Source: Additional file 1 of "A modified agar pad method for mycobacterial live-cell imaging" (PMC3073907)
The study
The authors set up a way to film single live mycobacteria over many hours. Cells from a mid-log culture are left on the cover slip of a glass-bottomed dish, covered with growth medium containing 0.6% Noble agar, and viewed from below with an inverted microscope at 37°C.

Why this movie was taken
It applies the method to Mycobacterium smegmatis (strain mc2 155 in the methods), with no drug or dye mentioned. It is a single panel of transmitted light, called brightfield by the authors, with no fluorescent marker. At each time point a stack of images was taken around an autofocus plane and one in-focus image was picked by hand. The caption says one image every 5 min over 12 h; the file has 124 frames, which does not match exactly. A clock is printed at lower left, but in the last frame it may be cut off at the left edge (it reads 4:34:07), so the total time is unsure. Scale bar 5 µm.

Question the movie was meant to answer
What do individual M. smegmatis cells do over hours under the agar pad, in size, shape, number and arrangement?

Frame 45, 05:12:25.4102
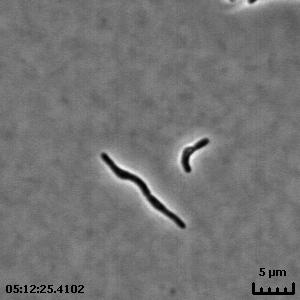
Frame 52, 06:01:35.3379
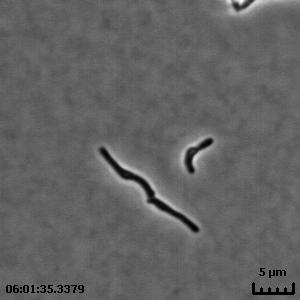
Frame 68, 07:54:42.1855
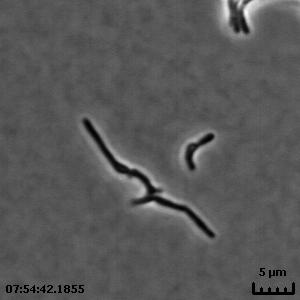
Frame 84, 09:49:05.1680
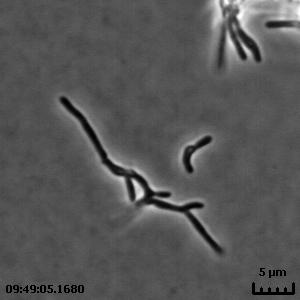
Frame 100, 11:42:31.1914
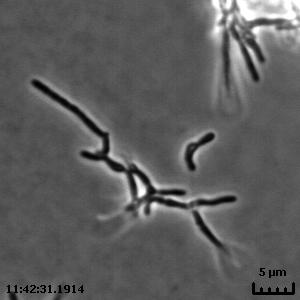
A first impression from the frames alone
Bend-then-break relay: a new pole grows at one junction, the sister bends nearby, then the sister ruptures at that bend. Frames: the same order occurs in two branches. After the first break (about 5:35), new poles emerge around 6:37, the shorter daughter's bend sharpens, and it ruptures there at about 8:16. After the 10:00 break a stub emerges by 10:10, the formerly straight base of the outer rod bows strongly between 10:17 and 10:45, becomes a corner, and an arm later grows from it. The outer rod then snaps at 12:04-12:11. Established: M. smegmatis separation is partly mechanical, and applied force can trigger cleavage at prepared sites. Inference: sisters held at a junction are levered by growing new poles, and the stress concentrates at an already built septum and chooses when it fails. Breaks would then pass along a branch rather than follow each cell's own timer. Alternatively, weakened wall at a mature site bends first and the growing pole is incidental.

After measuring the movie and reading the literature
Two bends precede breaks, but no relay
In one small family of mycobacteria, only two of seven measured breaks followed the proposed order (new pole grows next door, neighbour bends more, then breaks there), and one cell bent and broke with no such neighbour, so the movie does not show that breaks are passed along.

The tests that would settle cause (a septum or wall label, cutting one arm, changing agar stiffness) cannot be run on this movie. What can be counted goes against a relay: of seven measured breaks in one lineage, two follow the proposed order.

Those two are real. The shorter daughter has a shallow kink fixed in its wall about 4.3 um from the junction. It sharpens from about -12 deg at frame 60 to about -30 deg at frame 70, when a notch and then a new pole appear there. At the base of the outer rod the bend jumps from 7 to 34 deg in one interval (frames 91-92), is rounded at first, tightens to a corner by 96-97, and a pole grows from about 100. In both, bending precedes a visible break by roughly half an hour to an hour.

Five breaks do not follow the order. The first break shows a modest rising bend, from 2 to 16-18 deg, but has no new pole beside it, so a bend before a break needs no lever. The longer daughter broke within one to three frames of its sister while its break site was straightening, 19 to 5 deg. The 10:00 site was nearly straight. The sudden snap at frames 103-104 lies 8.5 um from the junction, not at the bow, and reversed a slight opposite bend. The right arm's site kept a steady bend of about -15 deg until a stub showed. Even in the two ordered cases, the shorter daughter's kink predates the first break and did not grow during early pole emergence, and the outer bow came as a step.

The simplest account is hinged mechanical separation, known for M. smegmatis, resisted by agar and by the attached chain. The movie cannot tell when the wall truly broke at the two bends: after the clear snap at 104, too, the new pole took about an hour to show. The rounded bow at frames 92-95 does suggest some wall bending before an overt break, so a local push there is not excluded.

The BCG movie does not repeat the sequence (0 of 1). The source paper shows frames of this movie in Fig. 2a but does not discuss bends or break order. The nearest result opened is the snap chain reaction along Streptomyces hyphae. In M. smegmatis, new-pole growth onset and division are reported as independent. What is left as new is small: a possible local push at two sites, with cause untested.

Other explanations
1) Leverage relay (the reader's). For: 2 of 7 breaks in the full order; in the shorter daughter the halves turn opposite ways while nearby poles grow; rounded bow. Against: 5 of 7 do not follow it; flat bend during early stub growth; step rather than gradual bow; sister broke at the same time while straightening; first break bends without a lever; new poles are nearby most of the time, so order by chance is easy. No chance-level test possible with 7 breaks. That stress materially advanced at least one break: about 12-15%; a general relay timer: under 5%.
2) Bend onset IS the break and the notch is only seen later. For: after the clear snap at 104 the new pole is first visible at about 112-116, a lag like the 8-9 frames between bend and stub in both cases. Against: rounded bow at 92-95. About 45%; overlaps the best explanation.
3) A weakened mature site yields first and the neighbouring pole is incidental. For: first break bends with no neighbour. Against: three other sites show no rising bend before a stub. About 30%; also overlaps.
4) Agar adhesion slip near a division site. For: one-frame step at 91-92. Against: a stub grows out exactly at the bend. About 15%.
5) Focus or frame-choice artefact. Against: sharp edges, lasting change, steady neighbour. Under 3%.

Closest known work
Nearest: PMC4999543 (opened): fast, hinged mechanical separation in M. smegmatis, and a 'chain reaction' of snaps along Streptomyces hyphae, possibly from tension built up as adjacent cells snap. Same: a neighbour's separation may hasten the next. Left as new: only a possible slow bend next to a growing pole in mycobacteria, at 2 of 7 breaks, cause untested.
PMC6978421 (opened, passages): new-pole growth onset and division are independent events in M. smegmatis; sisters snap apart. It tests pole-growth timing, not whether a neighbour's pole hastens rupture.
PMC3438161 (opened, passages): separation seen 160 min after a septal mark condenses, so sites can be prepared long before; bends not covered in the passages read.
PMC10928101 (opened, passages): division-site wall integrity and turgor; no sister leverage in the passages read.
AFM force-triggered cleavage work (recalled, not found) is an unread lead, so novelty is not established.

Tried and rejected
Drift, clock and splice artefacts: rejected. My first report said breaks other than the two lacked a rising bend or a neighbour; the first break had not been measured. Measured now, it does have a modest rising bend, and a seventh break (right arm) was added. Automatic maximum-bend search on the longer daughter jumped between sites, so fixed sites were used; part C of a check failed and was redone in a check. The stub-length threshold reads 1.3-1.4 um at frames 46-48 when no stub exists, so it fails as a length measure and is not used as evidence; stub emergence is by eye. Bend-width values outside frames 92-97 are unstable. One right-arm trace (frame 118) jumped to another cell and was ignored. The lower right cluster is too crowded to measure. BCG angles are approximate.

